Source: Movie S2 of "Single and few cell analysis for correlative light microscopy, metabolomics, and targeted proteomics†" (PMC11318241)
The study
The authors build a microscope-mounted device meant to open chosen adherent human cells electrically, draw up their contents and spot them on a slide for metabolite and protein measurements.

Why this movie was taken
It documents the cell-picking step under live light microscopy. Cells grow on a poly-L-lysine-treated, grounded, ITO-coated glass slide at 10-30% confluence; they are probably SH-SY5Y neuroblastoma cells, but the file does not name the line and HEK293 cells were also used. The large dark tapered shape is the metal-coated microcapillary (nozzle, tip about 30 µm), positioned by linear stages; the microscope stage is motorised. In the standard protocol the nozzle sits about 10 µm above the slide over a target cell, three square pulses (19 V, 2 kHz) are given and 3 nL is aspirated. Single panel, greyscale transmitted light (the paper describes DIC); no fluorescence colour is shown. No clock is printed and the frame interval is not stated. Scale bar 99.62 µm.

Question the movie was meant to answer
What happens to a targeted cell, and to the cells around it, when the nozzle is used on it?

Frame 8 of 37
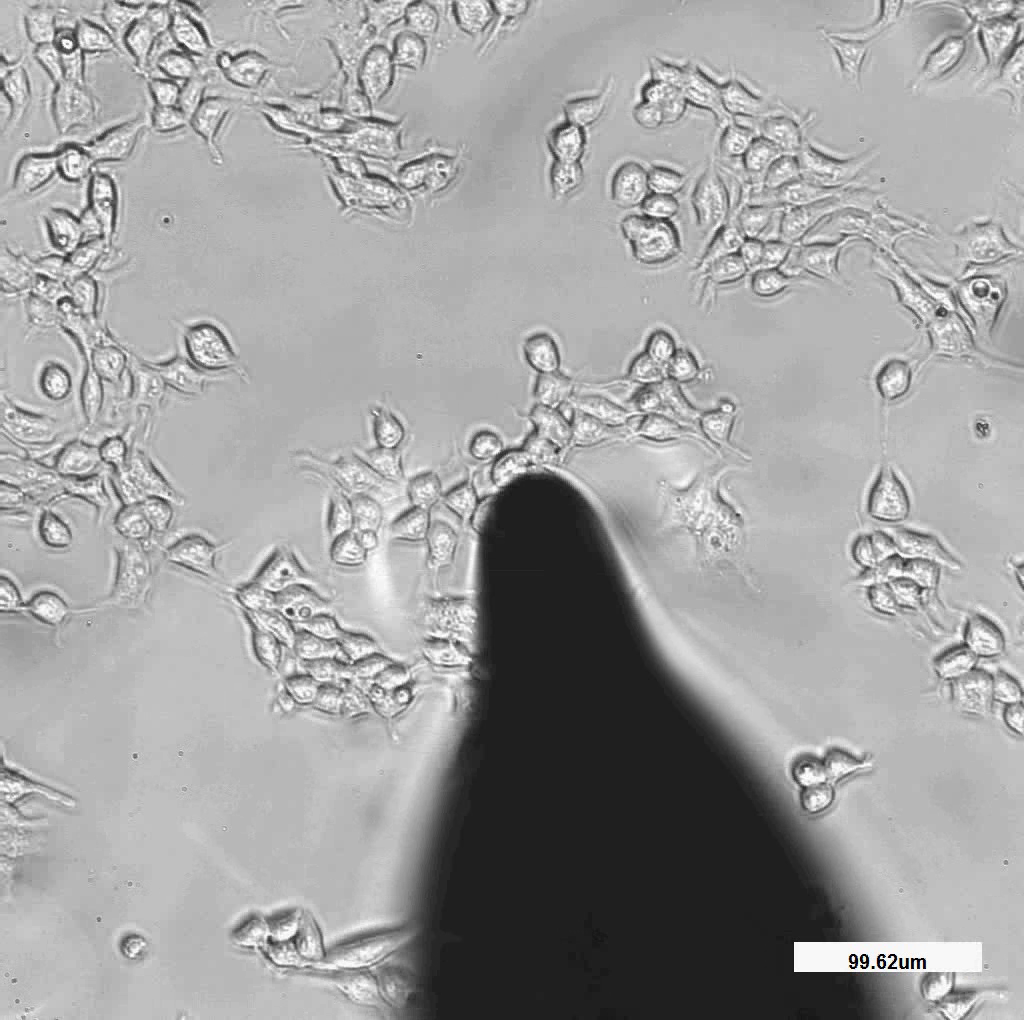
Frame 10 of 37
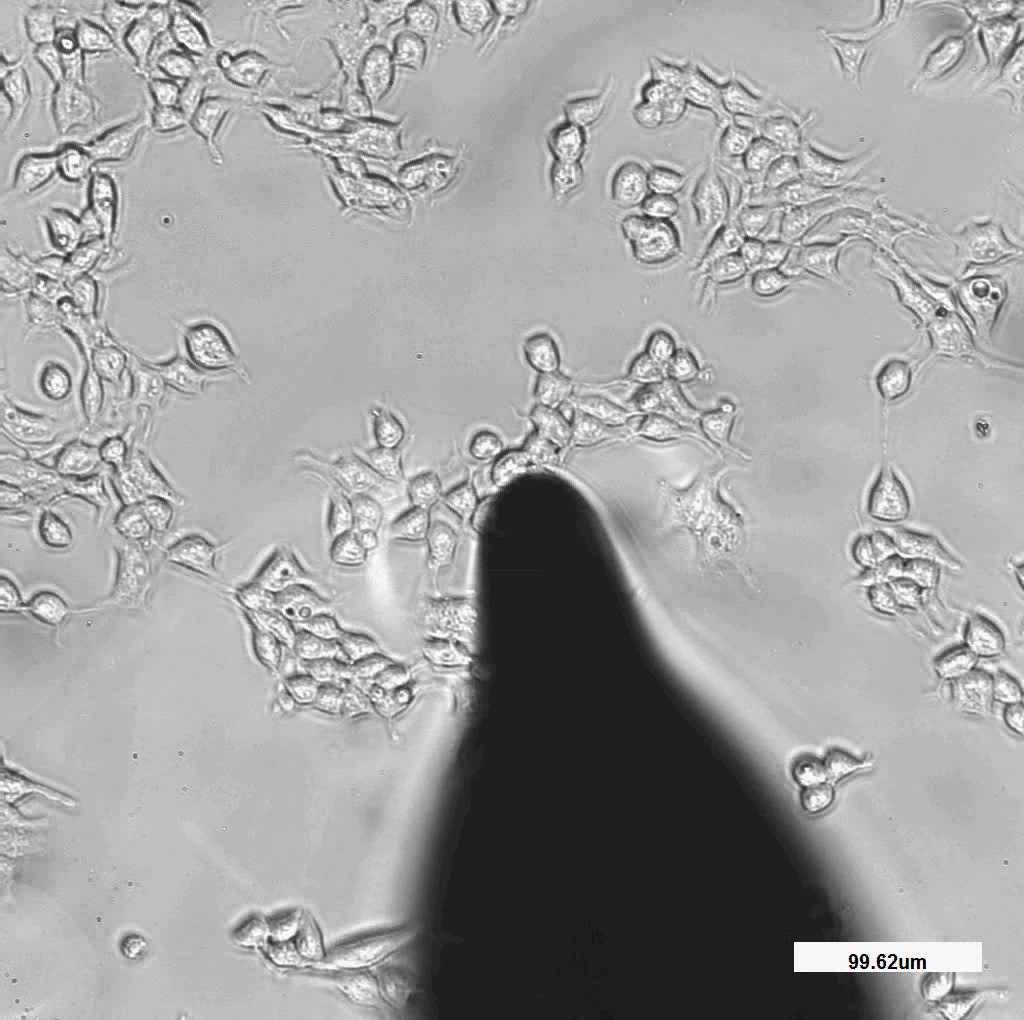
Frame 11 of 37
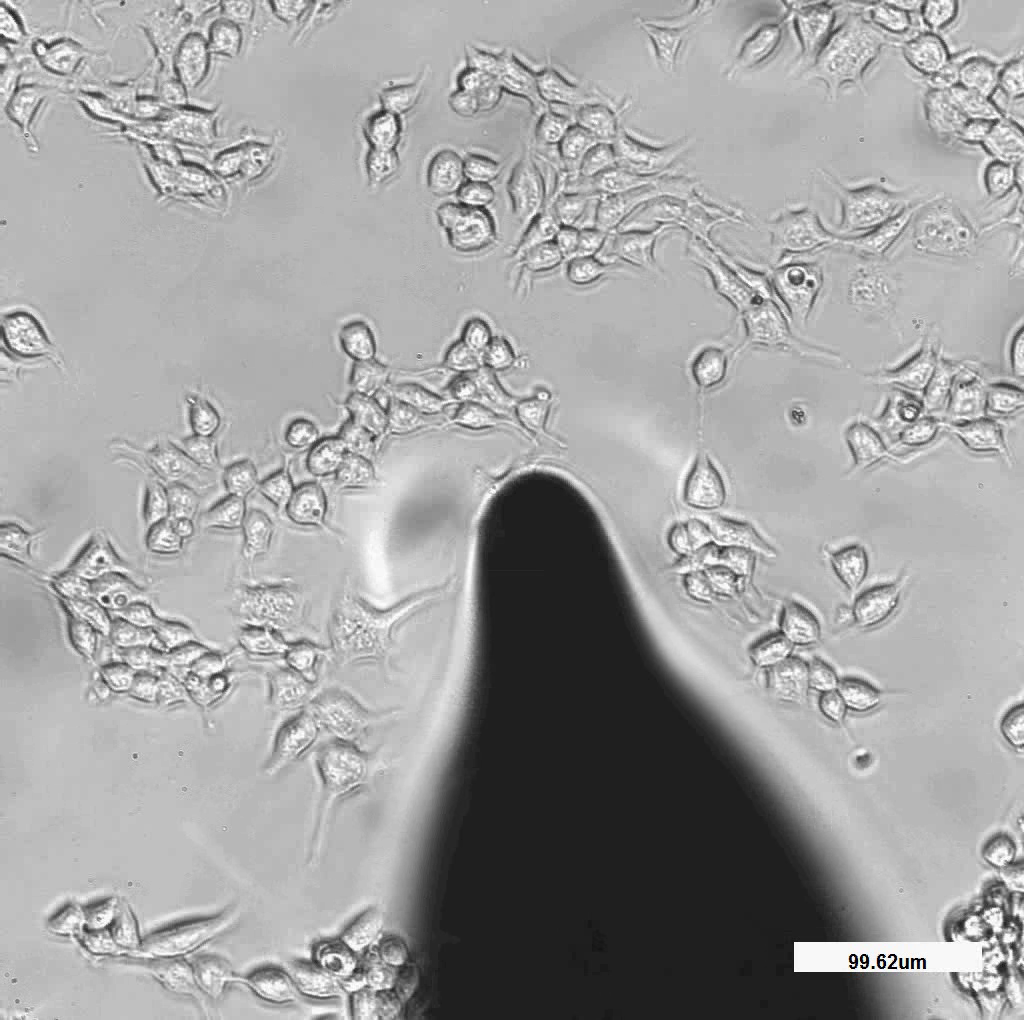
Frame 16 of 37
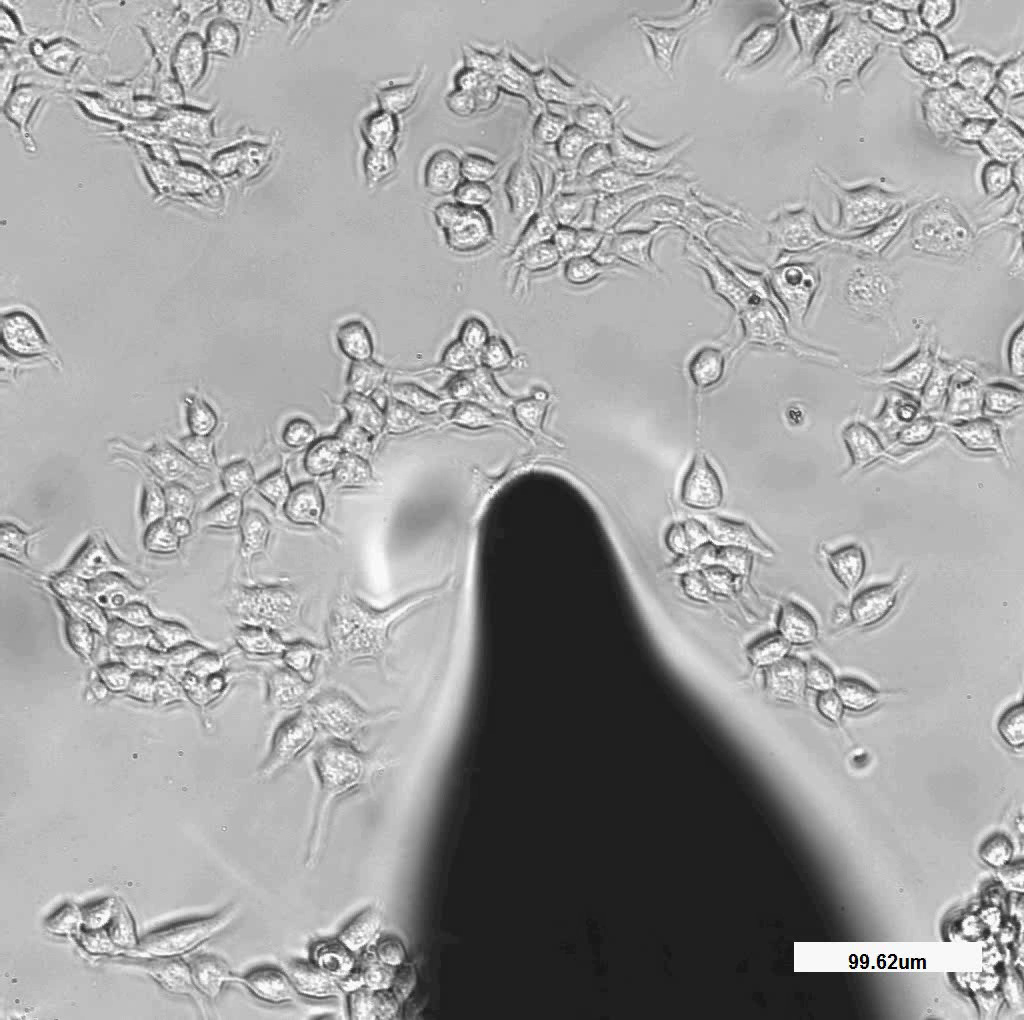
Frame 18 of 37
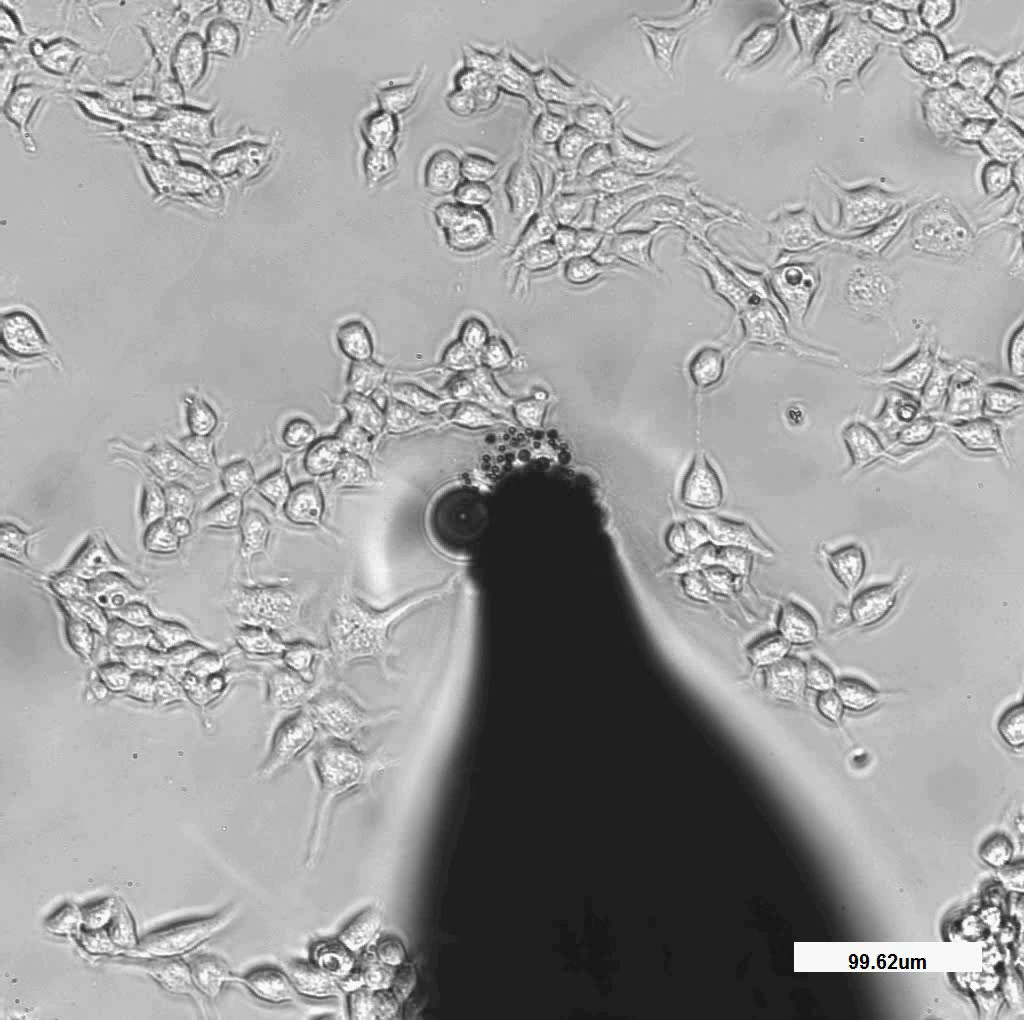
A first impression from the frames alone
The target cell seems to have printed its adhesion footprint into the conductive coating. Seen: in frames 8-10 the target is a faint, granular cell with concave edges and a trailing process. At the same stage position in frames 29-37 there is a flat pale patch with a similar overall outline and trailing process, set in darkened slide. The patch also fills in and roughens edges that looked concave and smooth before, as if very thin lamella or retraction fibres, barely visible in transmitted light, were included. Known: ITO darkens when reduced cathodically, and attached cells restrict current to an electrode (the basis of impedance sensing). Inference: the pulses may act as a one-shot, label-free print of where the cell sealed against the coating. The background describes no such imprint. It could give each picked cell a permanent record of position and contact area.

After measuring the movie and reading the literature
Electric pulse leaves cell-shaped pale prints on slide
When one cell was electrically burst, the conductive slide around it darkened at once but stayed pale where that cell had been, and stayed paler under the nine nearby cells or clumps measured, which kept their structure.

This report rests on one lysis event in one movie. The tests that would settle it (stripping the cell material, an adhesion label, a cell-free pulse, surface chemistry) cannot be run on the file.

What is seen is clear for the target. Before the pulses it is a thin granular cell with concave sides and a trailing process. At the same stage position afterwards a flat pale patch with the same lower body, left arm and tail lies in ground darkened to 0.62-0.75, while its lower body and tail keep 0.97 of their former brightness. The granules are gone (correlation about zero), and the picture then stays stable.

The neighbours give the best clue to cause. In the first frame after the pulses a halo darkens the slide around the nozzle. An automatic count found 9 of 9 cells or clumps within 140 µm paler than the slide next to them, typically by 3%; 5 of 5 in the strongest halo passed a 2% margin. Without a pulse 1 of 8 was paler and none passed. At the viewing position it was 4 of 4, of overlapping ground. So destruction of the cell is not needed for pale ground. Several measurements went the other way: shifted-mask nulls did not separate, a 70-90 µm bin was reversed, and one box beside the tip darkened. The effect at neighbours is small and partial, and compression could exaggerate it.

My reading is that exposed slide darkens electrochemically and cells partly mask it. ITO is known to darken irreversibly when reduced in neutral electrolyte, and adherent cells are known to cast shadows in electrochemiluminescence on ITO. Neither the polarity nor the material that darkened is known here; a deposited film remains possible, and cell residue may add to the patch.

Adhesion is the weakest part of the first reader's idea. The target patch exceeds the visible outline in places, which might be thin lamella, but the upper right holds bubbles, and among neighbours the pale area is not larger than the cell. A nearby pale ellipse, plausibly a bubble or contact print, shows that pale ground is not specific to cells.

The paper's own panels show dark spots, with a pale figure in Fig. 1d and Fig. SI-3 cell 2, the latter still there after 12 h; I found no remark on it in the passages read. What remains new is a modest thing: a lasting, reagent-free print made by the lysis pulse itself, reaching cells that were not lysed. The earlier method paper was not available to check.

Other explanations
1) Ghost of the lysed cell lying on the slide. As sole cause 10%: it does not explain paler ground at unlysed neighbours. As a contributor about 50%: bright grains and spiky rim fit residue, and residue cannot be separated from print without washing.
2) Coating stripped under the cell, 5%: patch is not brighter than before, and neighbours keep their structure (correlation 0.95-0.98).
3) Deposit of lysate, protein or electrode metal on open slide, masked by cells: not excluded, 20-25%.
4) Video compression holding textured blocks unchanged: as the cause of the target patch under 3%, since its texture changed completely; as an exaggeration of the 0.03 neighbour gain perhaps 15%. Against: outlines and a long process are followed, but both stage positions come from one compressed file and this was not tested directly.
5) Bubble, nozzle contact or optical shadow: shapes parts of the dark zone. Its right edge follows the nozzle flank at y=580 and 620 (808 vs 803; 823 vs 818 px) but not at y=500-540. The pale ellipse may be a bubble or contact print, so pale ground is not specific to cells.

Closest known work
Nearest: PMC9710227 (opened at passages): insulating adherent cells give shadow electrochemiluminescence images on ITO whose outline is close to the cell's. Same masking principle; it needs luminophore and coreactant and is a light image. PMC10895603 (opened at passages): reductive irreversible darkening of ITO in neutral electrolyte; no cell masking in passages read. PMC3675542 (opened at passages): impedance rises with cell-covered area on ITO; no printed image. PMC7729901 (abstract only): bubbles mask electrodes and react at the rim. Source PMC11318241 (opened): its panels show dark spots and pale figures without remark found. Left as new: joining the two known effects in a lasting, reagent-free print made by a lysis pulse, and its extension to nearby cells that were not lysed. The group's 2013 lysis paper (reference 14) was not found and could already describe it.

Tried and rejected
Against or weak: (a) shifting the cell mask did not separate: 22 of 164 shifts as high at view position (1.009 vs null mean 1.000), 59 of 164 at lysis position. (b) Radial bin 70-90 µm at lysis went the wrong way (cell 0.956, slide 0.969); bins beyond 90 µm differ by 0.003 or less. (c) First ring test: the largest neighbour gain was 0.029; most objects gained 0.005 or less, though these were far or in little-darkened slide. (d) Box over the left process 0.94 lay within the slide range 0.91-0.96; the box includes slide. (e) One cell box near the tip darkened to 0.894. (f) Profile across mask edges rises only well inside (0.91 outside, 0.917 at the edge, 0.964-0.972 at 8 px), so the automatic mask is wider than the pale area; for neighbours there is no evidence of a print larger than the visible cell. (g) Only 1 of 4 objects at view position lay in strongly darkened slide. (h) Upper target body 0.86, not 0.97. (i) IoU 0.60 set aside as contaminated. The hand-chosen boxes of a check (0.987-0.996 vs 0.89-0.92) mostly lie farther out for cells than for slide and are not matched in distance; a check is the better count.

